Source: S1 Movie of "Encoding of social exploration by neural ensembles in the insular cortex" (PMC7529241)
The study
The authors image the agranular insular cortex (AI) of adult male C57BL/6J mice through a miniature head-mounted microscope while the mice explore objects or unfamiliar mice, and ask how single neurons' activity relates to behaviour.

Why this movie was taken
It is an example of the basic recording. AI neurons on the right side carry the calcium sensor GCaMP6f (AAV vector, CaMKII promoter; brighter when calcium rises) and are viewed through an implanted GRIN lens, 0.5 mm in diameter. The mouse is freely moving, but only the microscope view is shown, as a single grey-scale panel. This is raw fluorescence, not a normalised ΔF/F movie. Recording was at 15 frames/s; the printed clock (bottom right) runs from 0.000 to 20.033 s in 300 frames, and playback is 2x real speed. There is no scale bar. The caption does not say which animal or behavioural session was filmed.

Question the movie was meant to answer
What does the raw fluorescence from this brain area look like in a freely moving mouse, and does it change over time, and where in the field?

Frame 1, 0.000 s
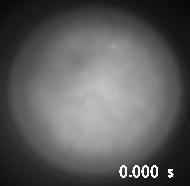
Neurons of the agranular insular cortex carry GCaMP6f here. Most are probably pyramidal cells, which the CaMKII promoter favours, but AAVs with this promoter also label many cortical interneurons (PMC10088982), so an inhibitory cell could be among them. This area is known to combine signals about the body's internal state with sensory, emotional and social information. When such a neuron fires, voltage-gated channels admit calcium, which binds the sensor and brightens it within tens to hundreds of milliseconds. Pumps and exchangers then clear the calcium, and the signal fades over several hundred milliseconds or longer after a burst. A firing neuron should therefore appear as a brief, soma-sized flash, and the recording asks whether and where such changes occur while the mouse moves freely.

At this moment the tissue under the lens gives a broad, uneven glow, with few distinct cell bodies. Resting sensor in somata, dendrites and axons, including those above and below focus, probably supplies most of it, since a head-mounted one-photon microscope does not reject out-of-focus light. One small brighter spot between the lens centre and rim could be a soma with raised calcium or simply a strongly expressing cell. A dimmer patch nearby and faint dark lines near the centre may be blood vessels or weakly labelled tissue. The fall-off toward the rim is largely optical. A single raw frame cannot separate activity from expression, so this is the reference for later change.

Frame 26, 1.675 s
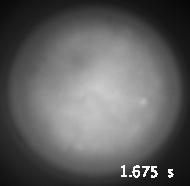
Individual insular neurons are now showing calcium transients at different times, while the background rises by only about 3%. The bright spot seen at the start lost half its contrast by about 0.5 s and kept fading until about 1.3 s, so it was probably a neuron clearing calcium after firing, rather than a cell that simply expresses more sensor. A second neuron, on the rim side of the dim patch, flashed at 0.6–0.8 s. A third, near the rim opposite the first spot, brightened weakly at about 0.54 s and again from 1.47 s. Between 1.54 and 1.675 s a well-separated fourth cell lit up sharply. That abrupt rise fits calcium entering during a short burst of spikes, although GCaMP6f fluorescence cannot give the spike count.

The dim patch and fine dark lines kept their places and contrast, which argues against tissue movement or a focus shift as the cause. The opposite-rim cell's second rise began about a tenth of a second before the fourth cell's, which could be shared drive or chance. Otherwise activity looks sparse and staggered; weakly active or deeper neurons could still be hidden in the glow. What drove each cell is unknown, since the mouse's behaviour is not shown.

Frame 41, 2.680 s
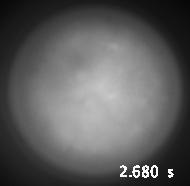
Activity is passing from one set of scattered insular neurons to another, and the cell that was bright at the very start fires again. The sharply lit fourth cell loses half its contrast in about 0.3 s and is only a trace by 2.35–2.55 s, as expected when pumps and exchangers remove calcium and GCaMP6f releases it, with no sign of strong renewed firing. The opposite-rim cell fades too. Meanwhile two weaker neurons rise and fall: one nearer the rim on the fourth cell's side, highest near 2.0 s, and one near the rim on the dim patch's side, highest near 2.2 s.

The first spot, beyond the dim patch, then returns in the same place, climbing from about 2.1 s to a peak at 2.61 s. A repeat flash shows that its fading was calcium clearance and not loss of the cell from focus. From about 2.5 s a neuron at the inner edge of the dim patch and two neighbours near the lens centre also begin to rise. These staggered onsets suggest largely independent firing, although they do not rule out shared input.

The diffuse glow peaks near 1.9 s and then falls by about 4%, perhaps from less activity in out-of-focus cells and processes, though blood absorption or illumination could do the same.

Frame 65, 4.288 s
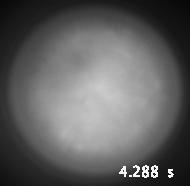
Insular activity moves on again, through a thinning of active cells and then to neurons in another part of the field. The cell beyond the dim patch halves its contrast by about 2.95 s and is a trace by 3.5 s. One of the two central neighbours peaks at about 2.8 s and is gone by 3.15 s, a brief transient that fits a few spikes; its partner fades more slowly. The cell at the inner edge of the dim patch is highest at 2.8–3.0 s and decays slowly, still clear at 3.48 s and gone only near 4.0 s, so it probably spiked for longer. The weak neuron near the rim on the dim patch's side fires a second time at about 2.95–3.4 s.

From about 3.5 s new cells build: some beyond the dim patch, one near the rim on the other side of the field, and by 4.288 s two close neighbours near the rim opposite the first cell. One of this pair is the opposite-rim neuron, firing again; the other had already flickered alone at about 3.8 s. Their shared rise could reflect common input or chance.

The diffuse glow stays level and then rises by about 3% at the end, perhaps from pooled activity in out-of-focus neurites. The dim patch holds its place, so tissue displacement does not explain the new signals.

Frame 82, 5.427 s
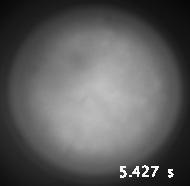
The insular population is at its busiest so far, and only quietens toward the end. The two neighbouring neurons near the rim peak together at about 4.36–4.42 s and then part: one fires again at 4.76 s without its partner, and the opposite-rim cell fires again alone at 5.23 s. The pair can therefore fire separately, which weakens the case for tight coupling without excluding shared input.

Meanwhile a cluster of neurons beyond the dim patch holds raised calcium for about a second, from around 4 s to 5.2 s, longer than one brief burst should leave it and so probably kept up by repeated firing. A neuron near the rim on the other side of the field stays raised for much of the same time, and another between it and the lens centre flashes sharply at 4.76 s. By 5.427 s most of these have faded.

The diffuse glow swells twice, near 4.4 and 4.8 s, by about 5–6%, and then returns to its starting level. Its rise over a few frames alongside many active somata fits pooled calcium in out-of-focus cells and neurites. Blood absorption usually changes more slowly, and the dim patch and dark lines keep their position and contrast, so movement and focus are unlikely causes.

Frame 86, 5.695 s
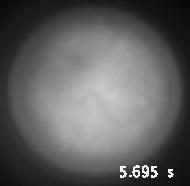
A short lull ends as two neighbouring neurons close to the lens centre raise their calcium. The smaller spot is barely separable from the background at 5.427 s, strengthens from about 5.56 s and is clear by 5.695 s; the other, just beside it, was already weakly raised and brightens over the same few frames. A rise over one or two tenths of a second fits GCaMP6f reporting calcium entry during a brief burst. Both sit exactly where the central pair was active near 2.8 s, so this is very probably the same two neurons firing together again. A repeated joint event favours shared input or a direct connection, although two cases could still be chance.

The tissue around them also brightens, with the diffuse glow recovering by about 3.5% across the field. Out-of-focus neurons and their dendrites probably add to this, so local activity may be broader than the two distinct somata suggest. The fine dark lines beside the cells keep the same contrast and the dim patch has not moved, so a change of focus is unlikely to explain the new signals.

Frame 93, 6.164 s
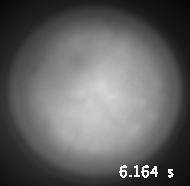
Several insular neurons raise their calcium in staggered succession, so this active spell is broader than the central pair that opened it. Of those two, the smaller peaks at about 5.90 s and has lost nearly half its contrast by 6.164 s, as expected when calcium clearance outpaces any further entry, while its neighbour stays bright throughout and so probably keeps firing. Meanwhile a cell near the rim flashes at 5.829–5.896 s and is already weaker by 6.03 s. Small spots across the fine dark lines from the central pair show at 6.030–6.097 s and then soften. Another patch nearer the rim is rising and is clearest at 6.164 s, in the same place as the weaker neuron active near 2 s; its slightly elongated form could be a soma with part of a dendrite, or two overlapping cells.

The diffuse glow also climbs by about 3.5% through the interval. Its rise alongside these transients fits pooled activity in out-of-focus cells and neurites, perhaps from shared input, but blood absorption or illumination could contribute. The spots peak at different times while the dim patch stays put, so neither a uniform brightness change nor sideways movement explains them.

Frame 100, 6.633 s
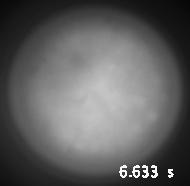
The broad active spell reaches its height and then collapses, while the neuron near the rim that flashed at 5.9 s fires again as its neighbours quieten. This cell rises from 6.30 s, peaks at 6.432 s more strongly than before and is softer but still visible at 6.633 s. That fits a second short burst loading the soma with calcium, followed by clearance. The elongated patch nearby peaks at about 6.30 s and has lost half its contrast by 6.633 s, so the two follow separate time courses. The longer-lasting central neuron halves over the same interval, and its smaller partner has merged with the glow by about 6.4 s.

The diffuse glow climbs to its highest level so far at about 6.30–6.37 s, some 11% above its level before the spell, then falls by about 7% by 6.633 s. The swell reaches every part of the field but is uneven, from about 8 to 13%, which a simple change of illumination would not produce. Its rise and fall within a few tenths of a second are as fast as the somatic transients, so pooled calcium in out-of-focus cells and neurites is the likelier source, with blood absorption a smaller possible contributor. A cell that brightens as the field dims must be reporting its own activity, and the dim patch has not moved.

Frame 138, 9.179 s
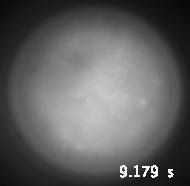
Some insular neurons now stay active for longer, unlike most of the transients seen so far. The cell that lit sharply at 1.675 s, just inward of the neuron that fired near the rim, rises from 6.97 s, peaks at about 7.37 s, sinks to about a third by 8.0 s and fires again to most of its first height at 8.51–8.58 s before fading. More than two seconds outlasts the usual GCaMP6f decay after one short burst, so it fired repeatedly. The second long-active cell is the opposite-rim neuron. It begins with a small transient at 6.70–6.77 s, then climbs in steps from 7.5 s with peaks near 7.64, 8.0 and 8.75 s. It is low when the first cell peaks and high when that cell is in its trough, so the two share an active period but not a common timing.

At 7.37–7.44 s the rim neuron and the opposite-rim cell's neighbour flash within a tenth of a second of the first cell's peak, which could be shared input or chance. A neuron between the first cell and the centre, in the place that flashed at 4.76 s, fires sharply at 8.78–8.84 s. Beyond the dim patch, another holds weakly raised calcium from about 7.8 s onward. The diffuse glow sags to 9.05 s and then rises 4% in two frames as both somata decay, so it does not simply follow them.

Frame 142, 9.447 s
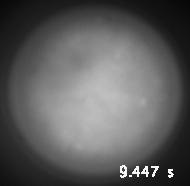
The two insular neurons that had stayed active are now clearing their calcium, with no sign of renewed firing. The first cell loses contrast gradually between 9.179 and 9.447 s but remains a distinct spot, while the opposite-rim neuron softens to a trace. The neuron between the first cell and the centre decays as well. Their parallel decline could follow the loss of a shared drive, but sensor decay alone would look similar.

The decline is not general. Beyond the dim patch, the neuron that has held weakly raised calcium for more than a second stays raised, and a cell beside it, where one was active from about 3.6 to 5.3 s, brightens from about 9.25 s. That neighbour's return suggests that this part of the field is being driven separately.

The sudden rise in diffuse glow that ended the last interval is undone here, with the field dimming by about 3% in less than 0.3 s. Calcium falling in out-of-focus cells and neurites could do this, though illumination could contribute; blood absorption usually changes more slowly. The dim patch and dark lines stay in place.

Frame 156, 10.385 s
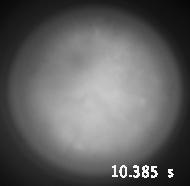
The two longer-active insular neurons now part company: one keeps clearing its calcium while the other fires again. The first cell stays distinct at 9.581 s, then fades to a weak spot that persists to 10.385 s, a slow tail that fits sensor decay after prolonged firing, perhaps with a little continued spiking. The opposite-rim neuron, only a trace until about 9.85 s, brightens from 9.916 s, is clearest at 10.050–10.251 s and is already softer by 10.385 s. That rise and fall fits a fresh short burst. Because the first cell does not join it, a constantly shared drive looks unlikely, although they could still share some input.

Beyond the dim patch, the weakly raised neuron remains so and its neighbour peaks at about 9.85–10.1 s. Near the rim on the dim patch's side, a small spot rises from about 10.18 s to a peak at 10.32 s. It lies where a neuron fired twice between 1.8 and 3.4 s, so this is probably the same cell active again.

The diffuse glow, low around 10.05–10.12 s, rises by about 5% by 10.385 s, while the opposite-rim cell fades, so that soma cannot account for it. Pooled out-of-focus activity is the likelier source, though blood absorption or illumination could contribute.

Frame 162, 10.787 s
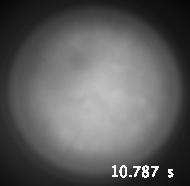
One insular neuron close to the rim fires briefly while the cells that were active around it quieten. It lies just outside the first of the two longer-active neurons, starts to rise at 10.452 s, peaks at 10.519 s, is softer by 10.65 s and only a trace by 10.787 s. A rise within one or two frames followed by a slower fall fits one or a few spikes and then calcium clearance. Its position matches the rim neuron seen near 5.9, 6.4 and 7.4 s, so it is very probably the same cell firing again. Its inner neighbour shows no matching rise, so the two do not always fire together.

The small spot near the rim on the dim patch's side decays more slowly, still clear at 10.59 s and weak by 10.787 s. The neuron beyond the dim patch that had held raised calcium for more than two seconds finally fades after about 10.45 s, as if its sustained firing had stopped. Both longer-active cells weaken to traces.

The diffuse glow peaks at about 10.45 s and then falls by about 4%, perhaps as calcium drops in out-of-focus cells and neurites, though blood absorption or illumination could contribute. The dark lines keep the same contrast, so a loss of focus does not explain the fading cells.

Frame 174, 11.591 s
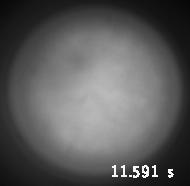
The population falls largely quiet after two more insular neurons, far apart, raise their calcium modestly. One is the neighbour of the opposite-rim neuron. It is barely separable from the glow at 10.787 s, stands out at 10.921 s and stays distinct through about 11.26 s, then softens by 11.323 s and is almost gone by 11.591 s. A quick rise, a hold of about a third of a second and then a decay suggest a short burst or two, without the prolonged firing inferred for the longer-active cells. Its place matches the cell that fired near 4.4, 4.8 and 7.4 s.

The other is the neuron beyond the dim patch that was bright at the start of the recording and again near 2.6 s. It is weakly raised from about 10.9 s, clearest at 11.19–11.26 s and fading by 11.4 s, at less than half its earlier height, so it probably fired fewer spikes. The two overlap in time, but one overlap between weak events says little about shared input.

The diffuse glow dims by about 3% over the interval. Less activity in out-of-focus cells and neurites could explain this, as could blood absorption or illumination, but a field-wide decline cannot produce local flashes. The dim patch and central dark lines keep their places, so tissue movement is also an unlikely cause.

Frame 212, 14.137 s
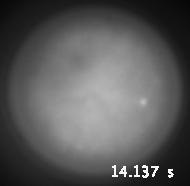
The quiet spell ends as three insular neurons that were active before fire again. At 12.06–12.19 s the opposite-rim neuron and the rim neuron outside the first longer-active cell rise together. The rim neuron gives one clear transient, halving by about 12.4 s. The opposite-rim neuron climbs in steps to a peak at about 12.93 s and has almost gone by 13.735 s, which fits repeated firing followed by clearance.

The first longer-active cell, about a quarter-turn away, starts at about 12.80 s and has a separate transient that peaks at 12.93 s, in step with the opposite-rim neuron. It dips by 13.13 s, rises again at 13.27 s and then climbs steeply from 13.47 s to its strongest brightness so far at 13.74–13.80 s; it is slightly softer at 14.137 s. The dips show distinct rounds of firing, the last the heaviest. Since the opposite-rim neuron joins the first round but decays through the others, the two may share brief inputs, but the strong final burst was driven separately.

The diffuse glow rises about 1% near 12.8 s and then declines, so general brightening cannot explain the strong cell; lower out-of-focus activity, blood absorption or illumination could cause the decline.

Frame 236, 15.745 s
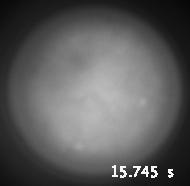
The strongly active insular neuron winds down through a further round of firing, and the opposite-rim neuron then fires again. The strong cell falls to about half its peak by 14.5 s, recovers at 14.67–14.74 s, and then fades steadily to a weak spot by 15.68–15.745 s. The recovery shows added spikes, so part of this slow decline is renewed firing and not sensor decay alone. The rim neuron just outside it flashes at 14.54 s, immediately before that recovery, and fades over the next half second. Their close timing could reflect shared input, although this rim neuron has also fired without its inner neighbour. Beyond the dim patch a much weaker spot shows near 14.67 s, perhaps a deeper cell.

About a quarter-turn away, the opposite-rim neuron rises from 15.34 s, is distinct by 15.477 s and slightly brighter at 15.745 s. It does so while the strong cell is still declining, which fits largely separate drive; but they peaked together near 12.9 s, so alternation is not a fixed rule.

The diffuse glow is about 3% higher at the end, most likely from out-of-focus activity, blood absorption or illumination.

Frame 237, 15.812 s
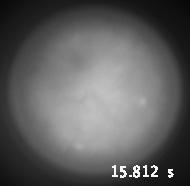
A fast, field-wide brightening starts in this single 67-ms frame step, and one of the two distinct insular neurons begins a new rise with it. The diffuse glow gains about 3%, the largest one-frame increase in the recording so far. It is uneven, from about 1.6 to 4% in different parts of the field, and strongest on the side away from the dim patch, in the tissue between the two cells. A change of illumination would raise all parts by a similar fraction, and blood absorption usually changes more slowly, so pooled calcium in out-of-focus cells and neurites is the likelier source.

The weaker remnant of the strongly active cell gains contrast by about a third, too much for lingering calcium alone, so it has probably just fired again. The opposite-rim neuron stays distinct and hardly changes. A small spot beyond the dim patch also becomes clearer. The dim patch, dark lines and both cells keep their places, which gives no sign of tissue displacement.

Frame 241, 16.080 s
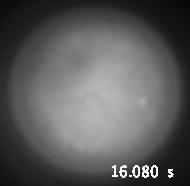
The strongly active insular neuron completes a fresh transient while the opposite-rim neuron clears its calcium. The strong cell roughly doubles its contrast over its 15.68–15.745 s low, peaking at 15.88–15.95 s, and still stands out at 16.080 s. So rapid a rise means new calcium entry, not slow clearance of an older load. The opposite-rim neuron, already near its peak at 15.812 s, falls to about half by 16.080 s, so any further spiking was too little to offset calcium extrusion and sensor unbinding. The two peaks lie within about a tenth of a second of each other, although the opposite-rim cell had begun to rise nearly half a second earlier.

The diffuse glow stays high for one more frame, brightest between the two cells, then falls by about 4%. Calcium dropping in out-of-focus cells and neurites fits this brief swell, and its timing alongside the strong cell's transient hints at a short shared drive. Illumination could contribute, but uniform dimming would not remove one soma's contrast while sparing the other's. The fine dark lines near the centre show no consistent change in contrast, so a focus shift is unlikely.

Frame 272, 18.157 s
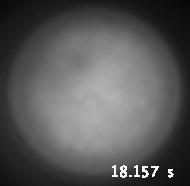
The last distinct insular neuron clears its calcium, two others near the rim fire in turn, and the population then goes quiet. The strong cell softens by 16.415 s, is faint at 16.750 s and leaves only a trace at 17.152 s. This steady decline over about a second fits extrusion and sensor unbinding with little or no further spiking. At 16.5–16.9 s a neuron near the rim, further round from the opposite-rim cell toward the dim patch's side, gives a single transient peaking at 16.75 s; no cell had been distinct there before.

The opposite-rim neuron, which had almost merged with the background, then rises at 16.95–17.02 s, peaks near 17.09 s, is only a trace by 17.487 s and gone by 18.157 s, which suggests a short burst. Its matching position makes a repeat firing very likely, and the strong cell shows no matching rise, which again favours largely separate drive. A weaker spot well inside the rim shares its timing.

The diffuse glow rises by about 4% to a brief peak at 17.152 s, then dims across the field. Out-of-focus neurons may have been briefly active too, but blood absorption or illumination could contribute. The dim patch and central dark lines remain in place, so neither tissue displacement nor a large focus shift readily explains the loss of both cells.

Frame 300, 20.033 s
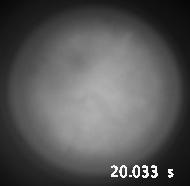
The insular population stays mostly quiet to the end of the recording, apart from one weak, late signal near the rim. A small elongated patch, less than a quarter-turn around the lens from the dim patch, is not distinct at 19.430 s, emerges by 19.63–19.698 s and is still visible at 20.033 s. It is probably a neuron with raised calcium, its shape perhaps reflecting a soma with part of a dendrite or two overlapping cells. The recording ends before its decay can be seen, so burst length cannot be judged.

Across the lens centre from it, an even weaker spot flickers at about 18.6 s and is clearest at 19.03–19.23 s, possibly a weakly active or deeper cell. The two long-active neurons show no clear return.

The diffuse glow is slightly lower at the end and lacks the large swells seen earlier, which could reflect less out-of-focus activity, blood absorption or illumination; bleaching is also possible. The dim patch and central dark lines stay put, so the late local brightening is unlikely to come from tissue displacement.

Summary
Agranular insular neurons, probably mostly pyramidal cells, admit calcium when they fire. GCaMP6f binds it and brightens, then fades as pumps and exchangers clear it. Over 20 s, about two dozen soma-sized sites flashed over a broad glow probably supplied mostly by out-of-focus somata and neurites. Many of the flashes are repeats by the same neurons: the spot at 0.000 s fires again near 2.6 s, a central pair at 2.8 and 5.7–5.9 s, and one rim neuron six times (5.9–14.5 s). Activity was densest around 4.2–4.8 s; a swell of the glow peaked at 6.3 s.

Two neurons a quarter-turn apart were the most active. One lit first at 1.675 s, then for about 2.5 s from 7.0 s, and most strongly at 13.7 s. The other, near the rim, fired about ten times between 0.5 and 17.1 s. After about 11.6 s few other cells were active, and the field was mostly quiet from 17.5 s until a weak signal at 19.6–20.033 s. The mouse's behaviour during these events is unknown.

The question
Raw insular fluorescence looks like a broad, uneven glow with a few soma-sized spots, and it does change over time. The movie shows this clearly: the spot at 0.000 s is gone by 5.695 s, when central cells are bright; two other cells stand out at 9.447 and 15.745 s and are absent at 20.033 s. The tissue moves by far less than a soma's width, so movement is not the cause.

Where it changes is answered partly. Flashes occur from near the centre to near the rim, with none resolved inside the dim patch, but blur, overlapping depths and the lack of a scale bar limit mapping. Spike counts and links to behaviour are not answered.

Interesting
1. The two most active neurons tend to be active in the same periods but not at the same moments. Their traces correlate weakly overall (about 0.35, more than most time-shifted versions), yet their rises do not coincide: one is low when the other peaks at 7.4 s, and both peak at 12.93 s. They may share a slow state while receiving different fast inputs. I am confident of their identity, much less of the cause. Longer recordings with source extraction and behaviour would test it.

2. A few neurons hold calcium for over a second, while others flash briefly. In the strongest cell, repeated re-rises show that renewed firing explains much of this; differences in calcium buffering or sensor level could add to it elsewhere. Combined electrical recording and GCaMP imaging in single cells would separate these.

3. The diffuse glow swells by about 2–11% within a few frames, unevenly across the field, and only weakly tracks the number of distinct active somata; it also ends about 7% lower than it began. In striatum, a similar neuropil signal reported pooled spiking of many cells (PMC6338468), and microendoscope backgrounds are known to fluctuate as fast as single neurons, with blood flow, focus and bleaching contributing (PMC5871355). The fast swells are probably pooled activity; the slow decline could be less activity or bleaching. A calcium-independent reference signal and constant-light controls would help.

